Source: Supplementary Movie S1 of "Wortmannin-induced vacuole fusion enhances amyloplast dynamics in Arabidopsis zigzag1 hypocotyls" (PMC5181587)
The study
The authors use live-cell imaging of dark-grown Arabidopsis hypocotyls to study how the vacuole relates to amyloplast movement and gravity sensing. They compare wild type (Col-0) with zig-1, a mutant in the vacuolar SNARE gene VTI11, which acts in vacuole fusion.

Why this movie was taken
It is the wild-type member of a pair; the other movie shows zig-1. Hypocotyl cells of a 3-day-old dark-grown Col-0 seedling express mCherry-HDEL (red), a marker for the endoplasmic reticulum (ER). Single confocal panel, labelled WT, 40 frames, one every 5 s; the printed clock runs from 0 to 195 s. No drug treatment is stated for this movie. The paper's text says organelle morphology was analysed in hypocotyl cortical cells, but the movie legend says only hypocotyl cells. The focal depth is not stated and there is no scale bar.

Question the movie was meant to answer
How is the ER arranged in wild-type hypocotyl cells, and what, if anything, changes in its shape or position over about 3 min?

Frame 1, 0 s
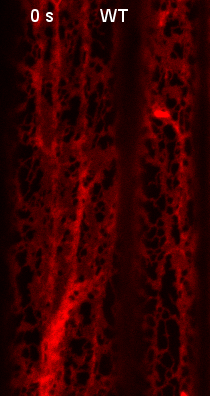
These elongated hypocotyl cells each hold a large central vacuole that presses the cytoplasm into a thin layer beneath the wall and into strands. The ER runs through this layer as one continuous membrane system of tubules and flat sheets, and mCherry-HDEL, retained in its lumen, shows where that lumen lies. In other plant cells, myosins moving along actin drag and remodel the ER, and thick bundles carry the fastest streaming. The experiment asks how this network is arranged and how it changes over about 3 min when VTI11 is working, as the reference for zig-1, where vacuole fusion is impaired.

At the start, two neighbouring cells, separated by a dim band along their lengths, both hold an open ER network. Fine tubules join at junctions to enclose marker-free polygons, and broader, evenly labelled patches between them are probably sheets. In the wider cell, ER gathers into long strands, the thickest running obliquely toward one end, probably along actin-rich cytoplasmic strands. The narrower cell has a finer mesh and a compact, intensely labelled body that could be an ER body, a store of β-glucosidase common in Arabidopsis seedlings, or a local ER aggregate. The marker-free gaps could hold cytosol, plastids or vacuole; this marker cannot distinguish them. A single frame cannot show streaming.

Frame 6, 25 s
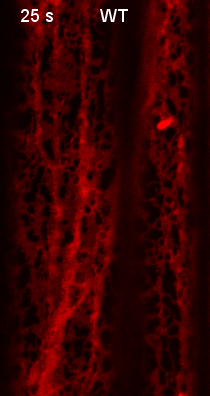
Both cells keep a continuous ER, but the wider cell rebuilds its ER within seconds. This is probably actin-myosin streaming pulling tubules, sheets and lumen through the cytoplasm. The ER strand along its side wall thickens by 10-15 s. The broad ER bridging this strand to the thick oblique one then opens, leaving by 25 s a slender oblique link between marker-free gaps. Meanwhile the thick strand loses about a quarter of its peak mCherry-HDEL signal while the rest of that cell keeps its level, so ER has probably moved along it or left the focal plane; bleaching would not be so local. At 5 s sampling, flow direction remains uncertain.

The narrower cell is calmer only away from its intensely labelled body. Its elongated meshes near one end remain recognisable and change least, whereas the finer mesh around the body rearranges about as fast as the ER of the wider cell. The body stays a compact rod, about twice as long as wide, as it tilts and drifts less than its own length, and the strand beside it fades. That stable shape favours an ER body over a transient aggregate.

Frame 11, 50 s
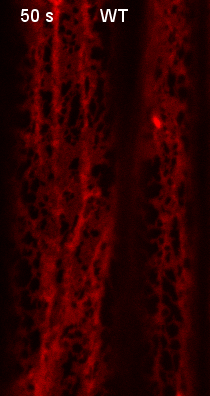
The wider cell keeps redistributing its ER, probably because actin-myosin flow along its strands changes from one moment to the next. The thick oblique strand frays from about 35 s, and by 50 s its lower part has given way to broad, probably sheet-like ER with small openings. Meanwhile, toward the other end, a lengthwise strand fills with mCherry-HDEL by 45-50 s, beside long marker-free gaps. Transfer from one strand to the other cannot be shown.

Some of this ER holds its place. A branched junction on the central strand and the large gap beside it persist, although the gap widens. In other plant cells, ER-plasma membrane contacts anchor such points; a bulky organelle could also occupy the gap.

In the narrower cell, the rod swings through roughly a right angle by 45 s and moves toward the wider cell, as if pulled or carried by local flow. It then looks shorter, probably from tilting out of focus. Nearby mesh looks more sheet-like, but its fine detail softens too, so loss of focus may explain part of this. Distant elongated meshes largely persist.

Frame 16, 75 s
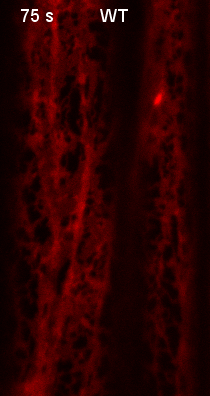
The wider cell rebuilds its oblique ER strand along nearly its former path, so the actin track beneath probably persisted or reassembled while its ER load changed. From about 60 s the short remnant lengthens, and by 70-75 s it is a straight, continuous strand. The branched junction on it holds until 60 s, then merges into the strand, so any anchoring I suggested there was temporary; the adjoining gap remains recognisable. Meanwhile, the lengthwise strand toward the other end loses its even mCherry-HDEL signal.

Between these strands, a marker-free gap enlarges abruptly by 55 s, then lengthens. Retracting or fusing tubules could open it, or an amyloplast or vacuolar bulge could push the ER aside.

In the narrower cell, the rod pivots almost in place until 65 s, then travels lengthwise by more than its own length in 10 s. This stop-and-go motion fits intermittent motor-driven transport or local streaming. Its rigid shape still favours an ER body, while distant elongated meshes change less.

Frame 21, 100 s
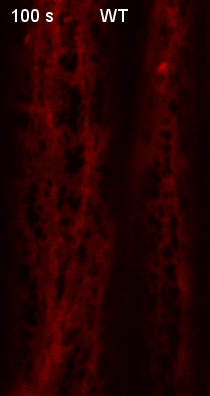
The wider cell's oblique ER strand loses its continuity again, but how much of this is real is uncertain, because fine detail and mCherry-HDEL signal fade together across both cells. Signal is now about a third below its 0 s level, and the blur that comes with it points to focus drift more than bleaching. The strand is continuous at 75-80 s and thins through its middle by 90 s. By 95 s its upper part ends in broad, diffuse ER, while its lower end stays a diffuse bundle. The break is confined to one stretch, so real ER movement along a lasting track could contribute.

Several marker-free gaps outlast this change, including the one beside the former junction, which suggests that bulky organelles or a vacuolar bulge hold them open. Another gap forms farther along by 90 s.

In the narrower cell, the rod shifts, turns crosswise and pauses at 80-85 s, then realigns and travels lengthwise away from the elongated meshes, covering roughly two body lengths overall. Alignment with travel fits transport along a track or local flow. Its dimming at 100 s probably means it is leaving focus. The elongated meshes are by then too blurred to follow.

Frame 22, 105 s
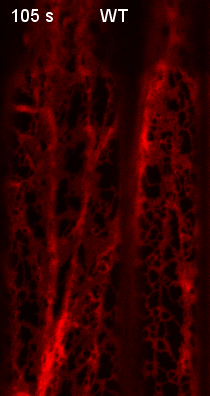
The ER has hardly rebuilt itself in these 5 s. Sharp detail and mCherry-HDEL signal return across most of both cells, while beyond a straight line toward one end the ER stays as blurred as before. The focal plane was therefore almost certainly reset while this image was being scanned, and little of the change can be read as ER movement. Such a recovery also means that the earlier fading was mostly lost focus rather than bleaching, and that the break in the oblique strand may partly have been the same.

The plane now reveals fine polygonal tubules in both cells, typical of cortical ER. In the wider cell, a lengthwise strand and the oblique strand converge into a thick bundle, with the oblique one forking toward the other end. In the narrower cell, a dense ER strand lines the side facing its neighbour, so this cell also has ER bundles as well as mesh. The large gap beside the former junction is still recognisable, which supports a bulky occupant. The narrower cell's rod is now only a soft blur where it lay at 100 s, right at the edge of the refocused part.

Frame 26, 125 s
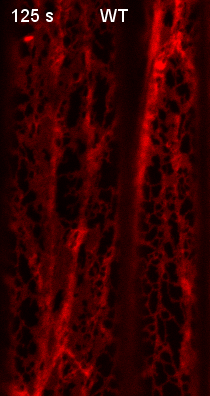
The wider cell takes its thick ER bundle apart while focus stays fairly steady from 110 s, so this time the loss is mostly real ER movement. The compact bundle loosens by 110 s, spreads into a perforated mesh by 115 s and is slimmer by 120-125 s, with a side branch at its base. Farther along, the oblique strand thins, and a small, dense patch of mesh marks its break point by 120 s. ER was probably carried along or off the actin track, though its direction is unclear. Two neighbouring gaps nearly merge by 125 s as the ER between them thins to a few fine tubules.

The wider cell also holds a rod, about half as long as the one followed in its neighbour, which pivots roughly a right angle almost in place. In the narrower cell, a compact body sharpens beside the thick side strand within half a rod length of where the earlier rod lay at 100 s. It first merges with adjoining dense ER, then is rod-sized and lies crosswise by 120 s, so it is probably that rod, now paused. Both fit ER bodies, tethered or in slack flow. This cell's mesh keeps its general layout.

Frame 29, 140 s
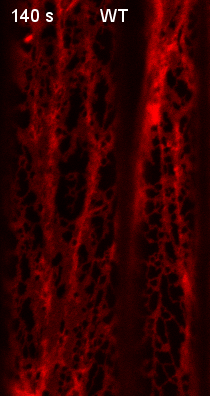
The wider cell keeps its oblique strand but loads it differently: one stretch fills as another empties. By 130 s the dense patch of mesh has resolved into a straight strand, and the upper stretch then thickens beside the large gap. From 135 s the lower bundle spreads into broad, probably sheet-like ER with small holes. Actin-myosin flow probably reloads the track unevenly, though ER passing from one end to the other is not shown. The gap keeps a smooth, rounded end, as if something bulky pressed there, yet fine tubules now cross it, so any occupant does not exclude ER completely. The rod only tilts in place, consistent with tethering.

The narrower cell's side strand broadens and loosens, and a large, dense ER accumulation forms along it by 140 s. Beside it, mesh aligns into lengthwise strands, while the distant elongated meshes persist. The compact body, probably the earlier rod, shifts by about half its length at 130 s and loses its outline by 135 s. It may have tilted or sunk out of focus, so its disappearance does not show that it was a transient aggregate.

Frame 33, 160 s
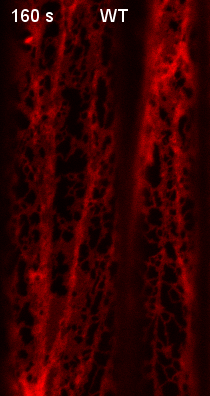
The wider cell rebuilds its oblique ER strand again along nearly the same path, strengthening the case for a lasting actin track whose ER load changes. The strand's lower stretch is lost in sheet-like ER at 145 s and returns in pieces from 150 s. By 160 s it runs straight into the lengthwise strand at a dense bundle. A short crosswise branch flares beside it at 150 s, then fades. The rod still only tilts in place.

In the narrower cell, the dense ER accumulation draws out into a streak by 145 s, breaks into patches and thins into an oblique strand by 160 s, so it was a passing pile-up. A smaller ER bulge on the same side strand shifts stepwise away from the elongated meshes from 145 s, suggesting flow that way. Those meshes keep their layout while individual tubules rearrange.

Correction: the wider cell's large gap loses its smooth, rounded end as ER crosses it, weakening my case for a bulky occupant.

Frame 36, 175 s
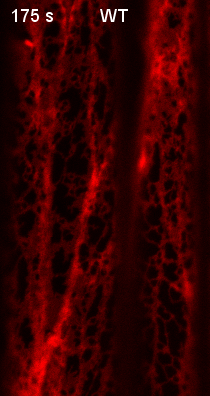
The wider cell keeps its oblique ER strand continuous this time and loads it unevenly. Its upper stretch frays at 165 s, then thickens from 170 s beside the large gap, with a short fork. Near the other end the bundle also gains ER, and a dense knot marks it by 175 s, while the lower part of the lengthwise strand slims. ER has probably been gathered onto the shared actin track; a small ER cluster on the lengthwise strand shifts toward the bundle between 165 and 170 s, although transfer between the strands is not shown. The rod pivots through about 45 degrees without travelling, as if still tethered.

In the narrower cell, dense ER on the side strand facing the neighbour withdraws away from the elongated meshes until 170 s, supporting flow that way. At 175 s an intensely labelled, spindle-shaped body appears beside a narrow gap. It matches the rod first seen in this cell in length and width, so an ER body entering focus or carried in between frames is likelier than a passing ER pile-up, though its arrival was not caught. The elongated meshes keep their general layout while some tubules are redrawn.

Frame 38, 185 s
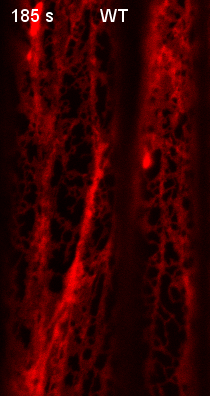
The wider cell now appears to stream ER both ways at once along different tracks, as organelles do elsewhere in plants, for example mitochondria moving both ways along actin bundles in Arabidopsis root hairs (PMC3953408). On the oblique strand, a dense ER mass forms above the former knot by 180 s and sits farther from the basal bundle by 185 s, while the thick stretch beside the large gap also extends that way. Behind it, the bundle splays into slender parallel strands. This pattern suggests flow away from the bundle, though local loading could mimic it. On the side strand, a large, intensely labelled spindle enters at 180 s and advances the opposite way, probably as cargo or an ER body. The nearby rod turns lengthwise and starts to travel the same way, moving a little more than its own length by 185 s. Its long pause in one place has ended, so any tether has been released or local flow has picked up.

In the narrower cell, the spindle-shaped body sharpens into a compact teardrop and barely moves, favouring a discrete body over a passing pile-up. The elongated meshes still keep their general layout.

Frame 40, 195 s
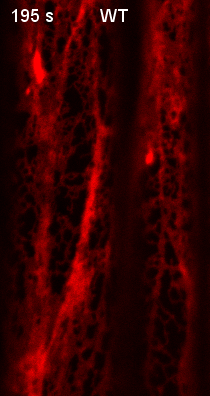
The wider cell's side strand now clearly carries cargo. The large spindle, almost fully in view by 190 s, advances between half and nearly its full length every 5 s, probably by actin-myosin transport or local streaming. The rod speeds up in the same direction: it lines up with the strand just ahead of the spindle at 190 s, then lies beside the strand at 195 s, about four rod lengths from its 185 s position. Two bodies of different size moving together along one strand fits a shared flow or track. On the oblique strand, the thick ER stretch extends the opposite way past a short side knob, supporting two-way streaming. The mass behind it spreads, probably into sheets.

In the narrower cell, the teardrop stays nearly put but shrinks slightly, probably tilting or leaving focus. Mesh fills the gap beside it and an oblique strand forms, while the elongated meshes keep their layout.

Over 195 s, the wild-type ER appears to stay one connected network whose strands reload within seconds while some mesh regions persist.

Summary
These two hypocotyl cells keep their ER as an apparently connected network of tubules, probable sheets and thick strands in the thin cytoplasm around the vacuole. In other plant cells, myosins on actin move and reshape the ER; that is the likely driver here, though actin was not imaged. The wider cell empties and reloads its oblique strand along nearly the same path: the strand is thick at 0 s, partly replaced by broad ER at 50 s, straight at 75 s, patchy at 125 s, rebuilt by 160 s and heavily loaded at 195 s. The narrower cell has a thick side strand, clear from 105 s, which gains a dense ER accumulation at 140 s and disperses it by 160 s. Its elongated meshes keep their general layout while individual tubules change. Intensely labelled bodies pause, pivot and travel, most clearly at 65-75 s and 180-195 s. The gradual fading and blurring up to 100 s and the sudden recovery at 105 s mostly reflect focus drift and a refocus made during that scan.

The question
The movie answers the question clearly for shape and position, but only partly for mechanism. Wild-type ER combines polygonal tubules, probable sheets and long strands (0, 125 and 160 s). Strands thicken, fray and reform within 5-25 s (compare 75, 125, 160 and 195 s). Turnover is uneven: after 25 s the elongated meshes still match their earlier pattern best (correlation about 0.7-0.8), against about 0.5 across the wider cell and as little as 0.3-0.5 around the narrower cell's moving bodies. Persistence can be followed only before and after the refocus, because the plane changed at 105 s. Some apparent losses, especially at 75-100 s, are at least partly focus effects. One optical plane, 5 s sampling and a single ER marker cannot settle flow direction along most strands, lumenal continuity, actin dependence or any link to vacuoles or amyloplasts. In the paired zig-1 movie, ER is squeezed around large rounded marker-free spaces, but it shows other cells in another plane, so two movies alone cannot measure the difference.

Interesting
First, compact bodies keep their form while moving: the narrower cell's rod from 0 s to about 125 s, the wider cell's smaller rod from 110 s, and the spindle and teardrop late on. They could be ER bodies storing β-glucosidase, which HDEL reporters also label (PMC3947992). Published ER bodies are about 10 µm long and 1 µm wide, whereas these rods look only about twice as long as wide and the movie has no scale bar, so I am moderately sure for the rods and teardrop, less for the spindle. A PYK10 (BGLU23) label, or their loss in nai1 or nai2 mutants, would test this.

Second, the oblique strand returns to nearly the same path, and late cargo runs opposite to ER on a neighbouring strand: the spindle and rod move toward the basal bundle while the loaded stretch grows away from it. This could mean lasting actin tracks of opposite polarity. I am fairly confident about the path and the cargo, less about ER flow on the oblique strand, which local loading could mimic. Faster imaging with Lifeact, plus latrunculin B or multiple myosin XI mutants, would test it.

Third, the narrower cell's elongated meshes persist near moving ER. ER-plasma membrane contacts may anchor them, as SYT1 helps stabilise cortical ER in Arabidopsis leaves (PMC5100027), or organelles may occupy the gaps; I am unsure which. Imaging VAP27, NET3C or SYT1 with tonoplast and plastid markers, and then contact-site mutants, could separate these.

